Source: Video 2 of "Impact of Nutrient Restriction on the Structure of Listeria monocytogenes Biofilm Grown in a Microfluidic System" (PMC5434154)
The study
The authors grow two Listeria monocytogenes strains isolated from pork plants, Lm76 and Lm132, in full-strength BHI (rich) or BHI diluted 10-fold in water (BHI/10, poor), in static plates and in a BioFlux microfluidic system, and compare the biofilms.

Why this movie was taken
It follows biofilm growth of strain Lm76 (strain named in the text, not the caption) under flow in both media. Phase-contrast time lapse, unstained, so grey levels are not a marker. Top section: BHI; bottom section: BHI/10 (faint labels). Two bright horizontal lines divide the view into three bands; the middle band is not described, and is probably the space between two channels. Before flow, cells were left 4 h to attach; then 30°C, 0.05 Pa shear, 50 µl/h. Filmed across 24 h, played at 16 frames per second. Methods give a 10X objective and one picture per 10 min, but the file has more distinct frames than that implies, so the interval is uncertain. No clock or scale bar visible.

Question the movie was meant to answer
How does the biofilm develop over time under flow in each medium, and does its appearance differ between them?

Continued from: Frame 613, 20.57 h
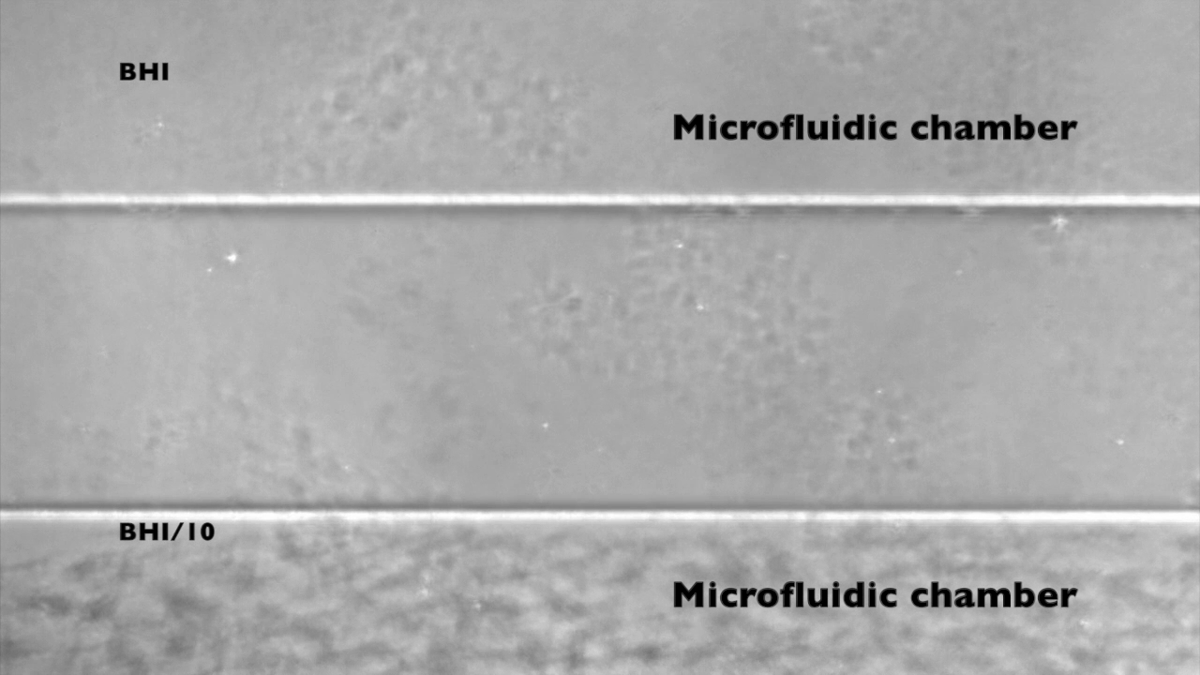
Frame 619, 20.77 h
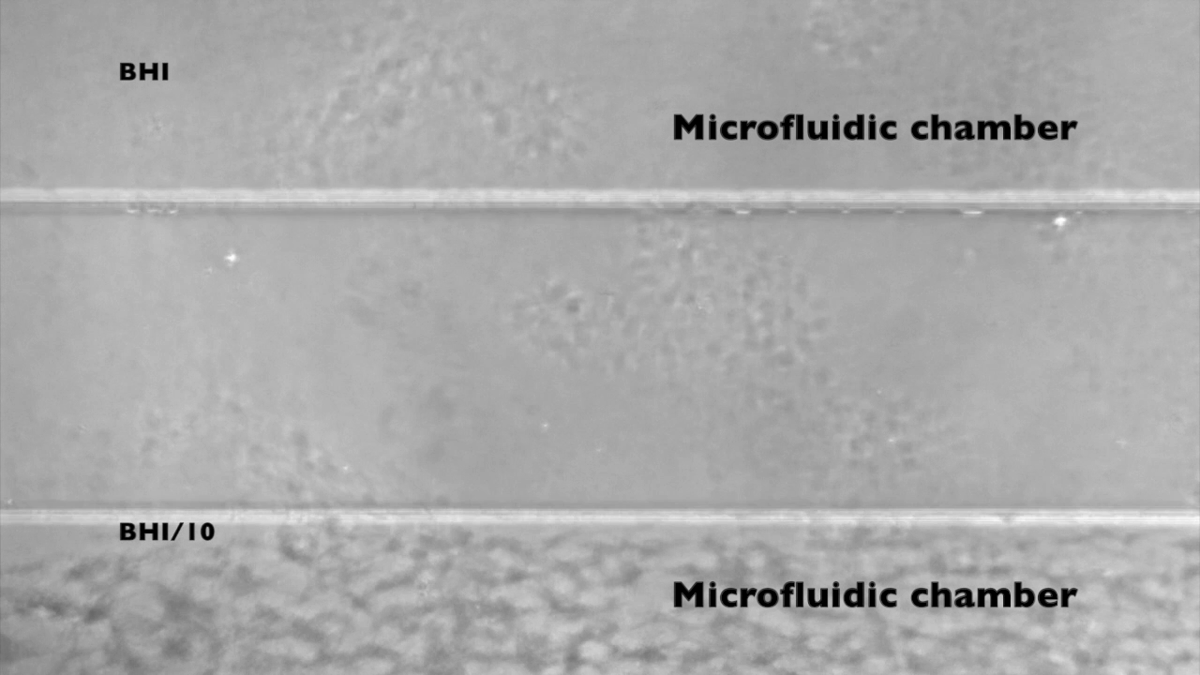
Lm76 in dilute broth has probably not reorganised in these 12 minutes; the focus has shifted and shows its layer at a different depth. Both channel walls change from a sharp line to a broad double one, and fixed specks in the cell-free middle band blur, just as the BHI/10 layer resolves into crisp dark strands around small pale islands. Growth or detachment would not alter the walls or the middle band. The strands and islands largely match patches already present just before the shift, so the arrangement existed earlier and only its contrast is new. The view strengthens the idea of a connected meshwork, probably cells and matrix enclosing gaps that could let broth reach deeper cells. However, phase contrast can reverse with focus, so the pale islands may be cell clumps instead.

The BHI population shows no such mesh at this focus either, which makes a layer hidden just out of focus less likely, though an even film remains possible.

The middle band responds clearly to a focus change of this size. Its steadiness until now therefore argues that the slow coarsening of the BHI/10 layer was real rather than optical.

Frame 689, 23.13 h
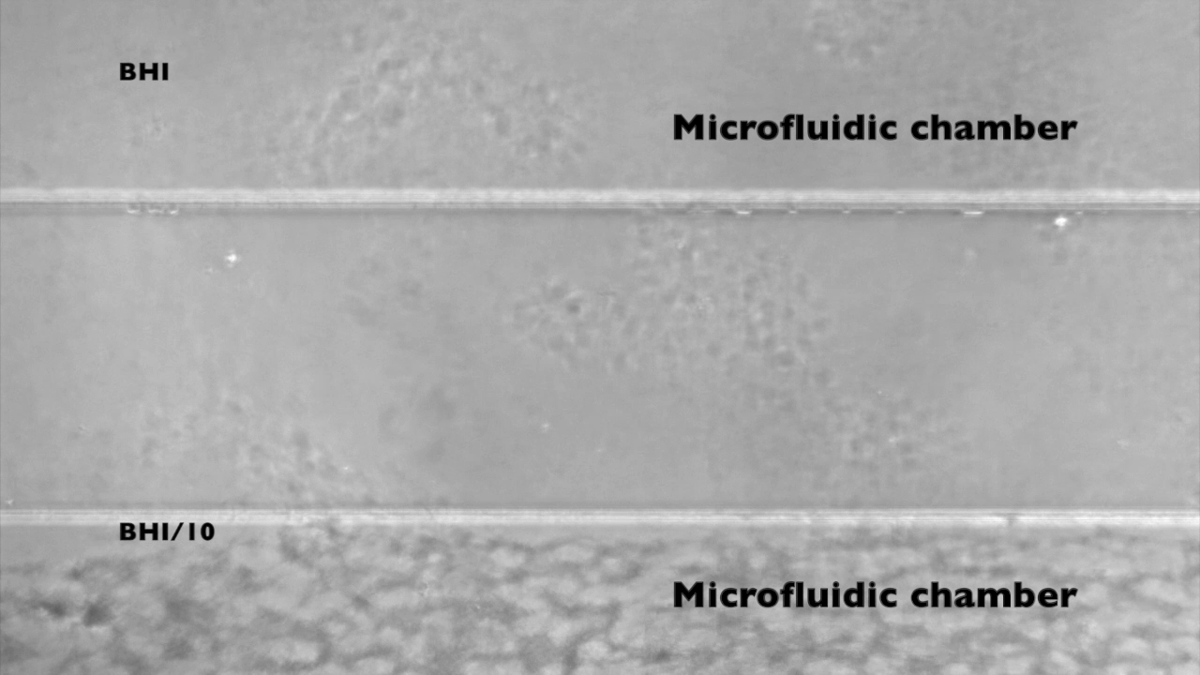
Lm76 in dilute broth is holding its meshwork under flow, with slow local remodelling and no sign of the layer breaking away. For more than two hours after the focus shift, the main dark strands of the BHI/10 layer stay in place around its pale islands, while some islands gradually change outline. Beside the dark oval body, the dense patch grows further into a compact dark clump, about two fifths larger in area. The mesh is therefore a lasting feature of the attached layer, probably held by cell contacts and matrix, rather than a passing effect of flow.

The layer changes clearly more than the middle band does over the same time, so focus drift explains little of it. Residual division, capture of cells, local loss and bending under shear could all contribute. Whether the pale islands are gaps or clumps remains open.

The BHI population still forms no comparable mesh. Nearly a day of flow has thus produced a clear difference in visible organisation, with a persistent network in poor medium only, but it does not establish which population holds more cells.

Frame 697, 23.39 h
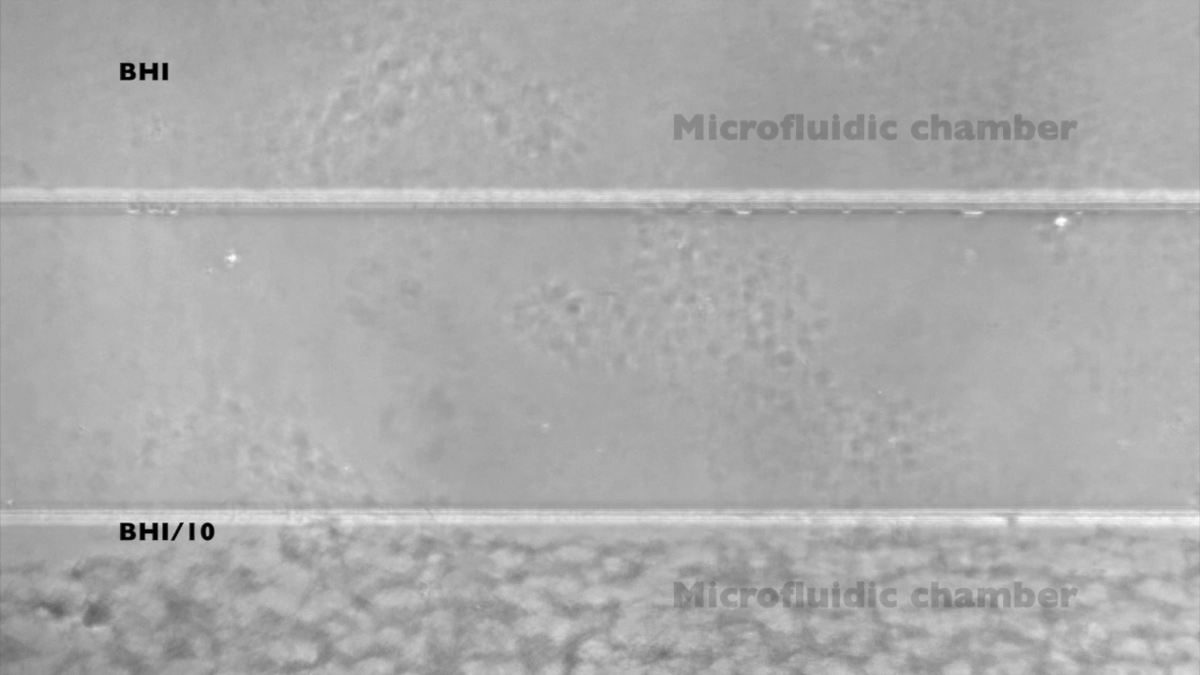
Lm76 in dilute broth has not visibly changed its layer in these 15 minutes. The strands of the BHI/10 mesh and the pale islands between them keep their places and outlines, with no piece torn away and no new clump captured. The interval is shorter than one division even at the rates known for rich broth at 30°C, so the stillness does not show whether the cells are growing or dormant. It does show that the anchorage, probably cell contacts and matrix, still withstands the flow.

As the caption over this chamber fades, the same mesh shows through it, so the network continues across that stretch of the channel and up close to the wall rather than forming isolated colonies.

The BHI population still shows no strand, cluster or mesh, including where its own caption is fading. The difference in organisation between the media therefore holds as the record nears its end.

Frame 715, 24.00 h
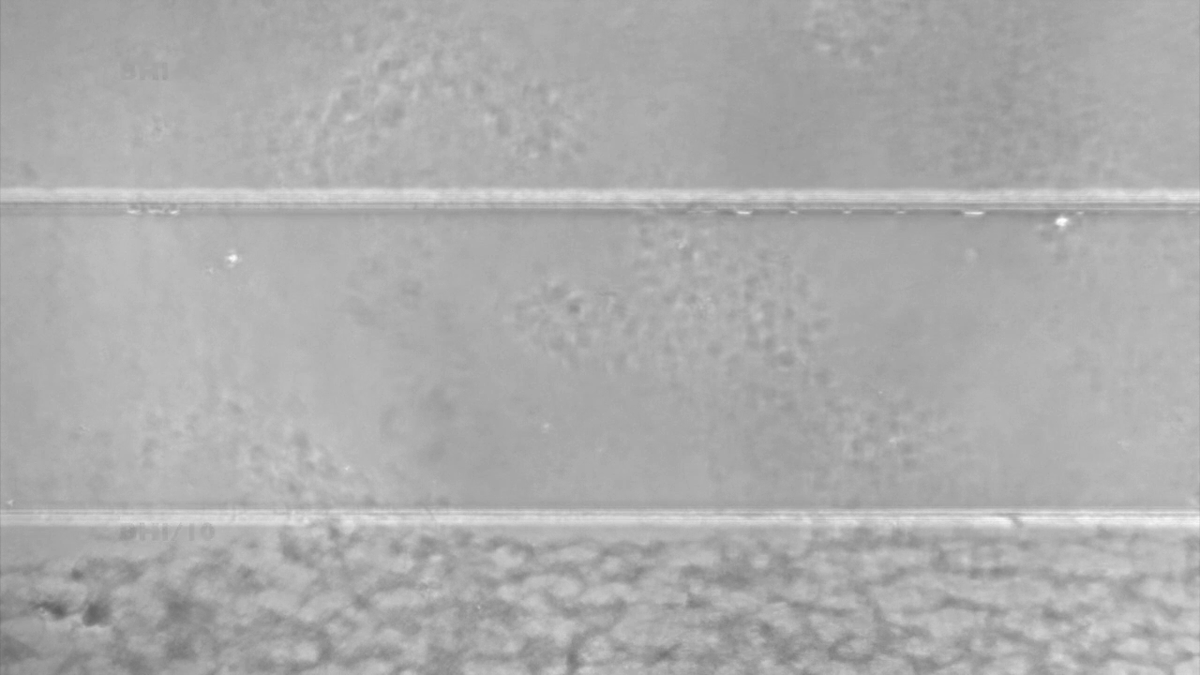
Lm76 in dilute broth ends the day with its network anchored and still being slowly remodelled. Over the last 37 minutes the BHI/10 strands, pale islands and dense clump keep their arrangement, with only small changes, slightly larger than those in the middle band and at about the pace seen over the preceding hours. No piece breaks away, so the attachment still withstands the shear, though this short interval cannot show whether the cells are dividing.

Other work on *L. monocytogenes* under continuous flow describes ball-shaped microcolonies surrounded by knitted chains of elongated cells (PMC3230620). The islands and strands here are compatible with that. They are also compatible with the honeycomb-like layers with hollow voids reported for many strains (PMC5617998), in which case the islands would be open gaps.

The BHI population ends without a comparable network, and its faint mottling resembles that in the middle band. Scarcity thus did not prevent colonisation, and it accompanied a distinct organisation, perhaps through cells elongating or failing to separate after division. A thin, even BHI layer could remain invisible, so relative biomass and the mechanism need staining and higher magnification.

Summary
Attached *Listeria* build biofilm when division and retention of daughters outpace removal by flow. Neither Lm76 population showed recognisable biofilm from 0 to 0.34 h. By 3.36 h, a faint fine texture had appeared in both chambers, clearest in BHI/10, probably from attached cells multiplying. The two then diverged. In BHI the grain peaked at about 3 to 4 h and faded between 4 and 9 h, leaving no distinct strand, cluster or mesh. In dilute broth, streaks along the channel thickened by 5.71 h, became coarser flecks by 8.74 h and merged into cloudier patches by 11.76 h, staying mainly aligned with the channel throughout. Gain then slowed: contrast rose about 10%, 6% and at most 5% over successive three-hour periods to 20.6 h, while wisps went on broadening. Beside a dark oval body, a dense clump gathered from about 16 h and kept growing past 23 h. A focus shift just before 20.77 h sharpened the layer into a mesh of dark strands around pale islands, which persisted to 24 h without visible breakaway. Cell contacts and matrix probably hold it together. In another strain, extracellular DNA is a structural part of flow-grown biofilm in 10-fold diluted BHI but scarce in full-strength BHI (PMC4686886). A companion movie of Lm76 in BHI/10 fits this: the DNase-treated chamber ends nearly bare, while the untreated one keeps its flecks.

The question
The movie answers this partly. In BHI/10, Lm76 progressed from sparse streaks (3.36 h) through a patchy layer (8.74–14.79 h) to a resolved, persistent mesh (20.77 and 24.00 h). In BHI, a faint early texture came and went, and no comparable structure appeared, so the visible appearance clearly differs between media. When the mesh formed is uncertain, because it was resolved only after focus changed, but its layout matches the patches present just before the shift, and those evolved gradually from the earlier layer. The movie cannot establish which medium supports more cells, thickness or living biomass, nor whether scarcity causes the difference: it shows one field per medium, without a cell-specific label, and founder numbers or focal plane could differ.

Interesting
First, the early BHI texture rose until about 3.4 h and then faded, while the cell-free middle band did not. Cells may have multiplied and then left; a companion BHI movie marks filaments detaching under flow. They may instead have closed into an even, low-contrast lawn. I am confident of the rise and fall, not of the cause. Counting cells in the outflow and staining the surface at 2, 4 and 8 h would decide.

Second, the BHI/10 strands aligned with the channel by about 4 h and never turned across it: 40–45% of edge contrast stayed within 20° of the axis, against about 22% for random directions. Meanwhile their width along the channel nearly doubled between 3.4 and 20.5 h. Flow-aligned chains that thicken in place would explain both. High-magnification imaging with membrane and septum stains, at several shear rates, would test this.

Third, pale islands fill the late mesh (20.77–24.00 h). They could be gaps carrying broth or rounded microcolonies. Their persistence is clear, their identity unknown because phase contrast can reverse with focus. Confocal stacks of labelled cells, plus flowing tracer beads, would distinguish them.

Fourth, build-up slowed gradually after about 10 h although broth was continually renewed, yet one clump kept growing. Growth, death and detachment may nearly balance, or contrast may saturate; confidence is low. Live/dead staining and a growth reporter would separate these possibilities.

